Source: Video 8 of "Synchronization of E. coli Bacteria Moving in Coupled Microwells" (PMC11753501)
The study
The authors trap single swimming Escherichia coli cells in circular microcavities moulded in PDMS, film how they move in confinement, and test whether cells in neighbouring cavities affect each other's motion. The strain is delta CheA, which the paper calls "smooth sailing".

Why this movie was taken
It belongs to the experiments on pairs of cells in neighbouring cavities. Two circular cavities (diameter 8 µm, depth about 2.5 µm) are joined by a microchannel 0.5 µm wide and 0.5 µm long, meant to let fluid pass but to be too narrow for a bacterium to swim through. There is one panel, with the two cavities side by side and the channel between them. Imaging is label-free transmitted light (the text says widefield phase contrast, the methods say bright-field) through a 100x objective at 30 °C; no fluorescent marker is used. Recordings in the paper typically had a frame interval of 0.23 s and lasted about 2 min; the timing of this file is not stated and no clock is printed. Scale bar 2 µm.

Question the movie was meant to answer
How does each cell move in its cavity over time, and what is the relation, if any, between the positions of the cells in the two cavities?

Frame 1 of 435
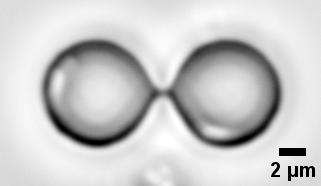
Two smooth-swimming *E. coli* each occupy their own fluid-filled cavity, and both bodies lie lengthwise along the curved side wall. They show up as bright, elongated patches because they refract light differently from the medium. One cell is on the side of its cavity farthest from the channel. The other is roughly a quarter turn from its own channel mouth, so neither blocks the opening.

In *E. coli* generally, ion-driven motors turn helical flagella that bundle behind the body and push it forward while the body counter-rotates. CheA normally phosphorylates CheY, and CheY-P makes motors switch to clockwise rotation, causing tumbles. Without CheA, the motors should turn almost only counterclockwise, so the cell keeps running and cannot steer by chemotaxis. In a cavity only a few body lengths across, such a swimmer soon meets the wall, aligns with it and probably follows it around. The wall-hugging posture here fits that, but one frame cannot show motion or direction, and the flagella are not resolved.

The narrow channel should keep the cells apart while letting fluid through. The experiment therefore asks whether flow stirred by one swimmer affects the other, as a lasting relation between their positions around the two walls. That cannot be judged yet.

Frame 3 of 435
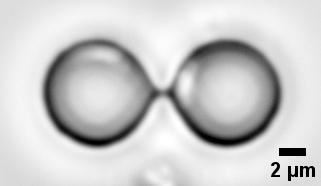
Both cells are swimming along their walls, which confirms the wall-following guessed earlier. Each circles clockwise as viewed and covers about a quarter turn in two frames, its body staying nearly tangent to the wall. At the usual 0.23 s interval this would be about 10 µm/s, plausible for flagellar propulsion and far too fast and directed for diffusion. Neither cell visibly reverses or tumbles, as expected without CheA.

The right cell has swept across its channel mouth without entering, so here the constriction only guides it past, while the left cell is heading toward its own mouth.

The shared direction need not mean coupling. In *E. coli* generally, the counter-rotating body and bundle make cells near a surface turn with a fixed handedness, so two independent cells near the same floor or ceiling could match. The left cell stays ahead by roughly a quarter turn, but similar speeds alone would preserve that offset this briefly.

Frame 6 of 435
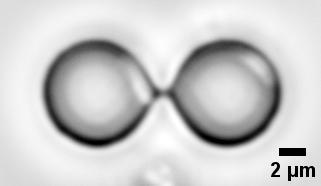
The left cell has stalled at its channel mouth while its neighbour keeps swimming, so the pair has fallen out of step. The left cell slid down the wall leading to the opening, then stayed almost still over the last frame step with its front pole at the mouth. A body nearly 1 µm wide cannot enter a 0.5 µm channel. Probably the flagella still push, but the pole is caught where the wall turns inward and must be deflected before the cell can move on. A brief loss of thrust, or flow through the channel, could also explain the pause; the flagella cannot be seen.

The right cell continues clockwise at a steady pace, about an eighth of a turn per frame, showing no visible response to the stall. The left cell's lead has shrunk from about a quarter turn to roughly a tenth or less. The earlier offset was therefore not fixed, and the mouth, which the right cell passed freely, can also delay a swimmer. Whether the offset recovers will say more about coupling.

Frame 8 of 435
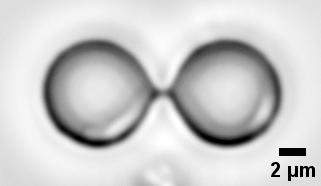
The left cell has freed itself and swum past its channel mouth. Its front pole swings from the wall leading into the opening to the wall leading away, the body spans the mouth without entering, and then it lies along the wall again. Because it kept going clockwise with no visible reversal, the pause was more likely a pole caught at the inward-turning wall than a change in the motors. Continued thrust probably levered the pole round, although brief thrust loss or flow cannot be excluded.

The right cell also keeps to its outer wall. Both cells cover roughly a sixth of a turn in two frames, the right slightly more and somewhat slower than its earlier pace. The left cell's lead is now only about a fifteenth of a turn, so the quarter-turn offset has not returned. The cells occupy similar angular positions, which coupling could favour, but a chance delay followed by similar speeds would do the same. Whether this alignment survives further laps is the better test.

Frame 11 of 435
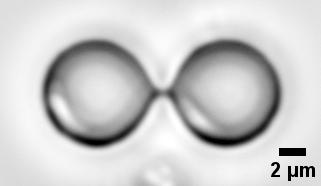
Both cells keep swimming clockwise along their walls at nearly matched rates, so the close alignment left by the stall has held for another three frames. Each covers just under a third of a turn, roughly a tenth of a turn per frame, with no visible stop, reversal or tumble. Along smooth wall the left cell moves as steadily as its neighbour, which supports the view that its pause came from the channel mouth rather than weak motors.

The left cell still leads by only about a twentieth of a turn. Sharing a direction and nearly the same angle, the cells reach the channel at opposite phases: the right cell now climbs the wall toward its mouth while the left nears the far side of its cavity. Flow through the channel might stabilise this arrangement, but equal speeds would preserve it over so short a stretch. The right cell's coming passage is a useful test, since a delay there would widen the left cell's lead unless the pair readjusts.

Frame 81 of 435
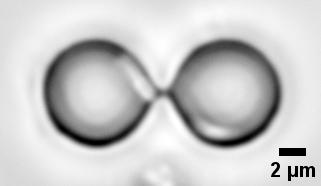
The two cells remain clockwise wall-followers, and the close alignment of frame 11 lasted well beyond it before giving way. The pair stayed within about an eighth of a turn for some five laps, to roughly frame 65, with the lead changing hands. The right cell then drew ahead: in the latest lap it leads mostly by an eighth to a quarter, and by about a third now. The pair is therefore not rigidly locked at matching angles. A hold of several laps followed by drift is what weak coupling could give, but two swimmers of nearly equal speed would do it too.

Much of the change within this lap comes near the mouths. The right cell slowed modestly as it crossed its opening, letting the left cell close some of the gap, then pulled ahead along smooth wall. The left cell now has its front pole at its own mouth and has barely advanced over the last frame while the right cell swam on. Recurrence in the same spot strengthens the idea of a pole pushed against the inward-turning wall. Flow through the channel could contribute, but it is not visible.

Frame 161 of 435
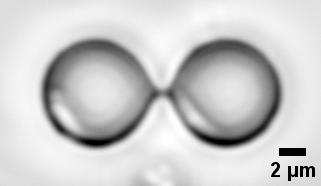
Close alignment has returned, but because the right cell lapped its neighbour, not because the left cell was drawn back. From a lead of about a third of a turn at frame 81, the right cell kept gaining, passed through opposite positions at about frames 82 to 108, and came round to catch the left cell from behind. This is a phase slip of one whole turn relative to frame 11. Through it the right cell averaged a lap in about 9.9 frames and the left in about 10.8, so a speed difference drives the slip.

In the latest lap the left cell starts an eighth or so ahead, its lead rises to about a sixth, then falls almost to zero. Each cell slows near its own mouth, the left without the near-standstill seen before, so its delay varies between passages. The right cell also gains on smooth wall late in the lap.

Both cells still run clockwise at about a tenth of a turn per frame, with no visible reversal, as expected without CheA. Many laps in a sealed space have not visibly slowed them, so the motors probably still have ample proton-motive force. Rigid locking does not fit a full slip; weak coupling, or independent swimmers of slightly different speed, still could.

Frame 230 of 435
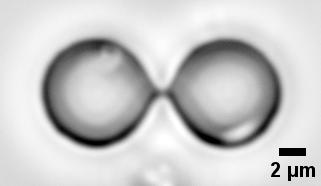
The left cell repeatedly leaves its normal wall-following posture in this interval. Near frame 188 it turned faint and stood off the wall before its mouth, and around frames 193 to 195 it left the far wall briefly. Now, partway from the far side of its cavity toward its mouth, its body first looks short and slightly off the wall, then becomes a small, faint patch that barely advances. The neighbour stays sharp, so a general focus shift is unlikely. The left swimmer has probably tilted toward the floor or roof, since a depth of about 2.5 µm leaves room for that. Brief sticking or a disturbed flagellar bundle could also do it; a CheY-P-driven tumble is not expected without CheA.

The near-alignment of frame 161 held within about an eighth of a turn for some four laps, to about frame 204, despite these disturbances. It then opened into a right-cell lead of about a quarter turn, held through most of this lap, and about 0.4 as the left cell falters. The right cell meanwhile circles at about a tenth of a turn per frame. Delays therefore arise away from the mouths too.

Around frames 203 to 207 another rod-like, blurred body crosses the left cavity on a straight path and continues beyond the rim. It is probably a bacterium swimming in a layer outside the cavity, since the wall does not turn it.

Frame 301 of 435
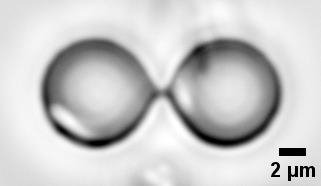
The left cell has returned to wall-following after the disturbance at frame 230, although short or tilted views recur, at its mouth near frame 246 and on the far wall at frame 290. Through the lap ending now its body lies almost tangent to the wall. Brief, repeated tilts or snags therefore fit better than lasting flagellar damage. Both cells still circle clockwise in about ten frames with no visible reversal, as expected without CheA.

The right cell's gain did not reverse; it went on to a second phase slip. The left cell's stall carried the pair through opposite positions at about frames 230 to 233. The right cell then followed the left by roughly a quarter turn for about two and a half laps before closing up, and near-alignment returned from about frame 268. In this lap the left cell leads by about a fifteenth for several frames, then its lead shrinks as it rounds its mouth, and the right cell, faster along its outer wall, finishes about an eighth ahead. A pause near alignment between slips is what weak coupling would give, but stalls and unequal speeds can also set the timing.

A dark patch lies over the rim beyond the right mouth. Blurred streaks outside the cavities have drifted toward it from the left cavity's side, so it is probably an out-of-focus object outside; the right cell swims past it without stopping.

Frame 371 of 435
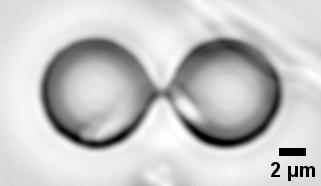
The near-alignment held for about another four laps, to roughly frame 344, and then opened. Around frame 345 the left cell paled and nearly stopped before its mouth, and near frame 358 it left the wall there, while the right cell swam on. By frame 360 the right cell led by almost 0.4 turn.

Both cells still circle clockwise without a visible reversal, but a different part of the wall now slows the right cell. Past the top of its lap it runs slightly off the wall, then its front pole meets the far side at an angle. It slows to under half its usual pace, probably until thrust levers its body back to tangent. Its lap takes slightly longer than the left cell's, so the snag looks mechanical rather than a motor switch, as expected without CheA. The left cell meanwhile slows at its mouth and cuts a straighter path beyond it, perhaps slightly tilted.

Blurred bands have crossed the right cavity since about frame 330. They continue outside the rim and drift, and the right cell kept laps of about nine to ten frames beneath them until about frame 358. They are therefore probably an object outside, not an obstacle in its path, although some effect on the later snag cannot be excluded.

The right cell's lead shrinks unevenly through this lap from over a third of a turn to under a quarter, so it is not rigidly held.

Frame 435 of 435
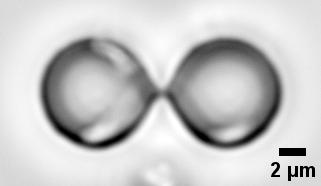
A second body appears over the left cavity in the last frames, and it comes from outside rather than from division. A blurred object nears the junction of the two cavities from outside at frames 431 and 432; at 433 a rod appears just inside the rim by the mouth, and it covers about a quarter turn by 435. The original cell can be followed separately: it shortens and fades on the upper far wall, probably tilting, then trails slowly along the top. An earlier visitor crossed this cavity around frames 399 to 404 and left beyond the rim, so these are probably bacteria swimming in another layer. Whether the last one enters the cavity cannot be told before the movie ends.

The main change in the pair came earlier. From about frame 378 to 386 the right cell slid along its wall at about a third of its usual pace, its leading pole against the wall and its rear tipped inward, and that lap took about 16 frames instead of 10. It then swung tangent and resumed speed. A caught pole or a disturbed bundle could do this; a tumble is not expected without CheA. The delay turned its quarter-turn lead into a left-cell lead of about a fifth.

The left cell then tilted and lagged around frames 408 to 412, and the right cell's lead of about a quarter turn returned, reaching about 0.4 as the left cell falters again. These jumps follow stalls of one cell, with no visible response by the other, which argues against rigid locking.

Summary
Two smooth-swimming *E. coli* circle their separate cavities, both clockwise throughout. Flagellar thrust probably presses each body against the curved wall, which turns it into an orbit. No sustained reversal is visible, as expected without CheA.

The right cell completes about 43 laps at 10.1 frames each and the left about 40 at 10.7 (about 2.3 and 2.5 s, or 8 to 9 µm/s, if the interval is 0.23 s). Swimming therefore stays well powered for 435 frames, about 100 s.

The left cell is delayed most on the wall leading to its mouth, where it sometimes almost stops (frames 6 and 81); the right cell slows only slightly at its own. The left cell also tilts or leaves the wall at times, most clearly near frames 188, 230 and 409. The right cell snags from about frame 378 to 386, and that lap takes about 16 frames. Other bodies cross the left cavity near frames 205 and 401 and reach it from outside at the end.

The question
Largely yes for the motion: persistent clockwise wall-following with brief delays. For the relation, the cells favour matching angles but slip. They stay within about an eighth of a turn over roughly frames 6 to 67, 155 to 204 and 268 to 344. Between these the right cell laps the left, passing through opposite positions near frames 82 to 108 and 230 to 233. After frame 344 the offset is less settled: the right cell leads by a quarter to 0.4, loses this in its snag, then regains about a quarter.

Rigid locking is excluded. The offset is within an eighth of a turn in 46% of frames, against 25% with no preference. The same measure gives 23% for the unconnected pair of Video S7, and 71% with no slips for the smaller connected pair of Video S9. This supports weak coupling with phase slips. One pair is limited evidence: reordering its drift at random gave as much alignment in about 2 to 6% of trials. The shared direction is not evidence of coupling, since the unconnected cells also circle clockwise and *E. coli* near a surface has a fixed handedness (PMC13078776).

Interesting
1. The alignment holds, slips and holds again. I am confident of the pattern; flow through the channel as its cause is probable, not seen. Blocked but identically shaped channels and many pairs would test it.

2. Single-cell stalls move the pair: the left cell's tilt at frame 230 pushes it through opposition, and the right cell's snag at 378 to 386 reverses the lead. The delays are clear, their cause uncertain. Flagellar labelling could separate a tilted or caught body from a loosened bundle.

3. Bacteria seem to swim past in another layer. A body crosses the left rim near frames 203 to 207 and again near 398 to 404, so the second body at the end is probably another visitor, not a daughter cell. Blurred bands over the right cavity from about frame 330 also extend outside it, and do not slow the right cell at first. Focal stacks would show whether visitors ever enter or disturb the flow.

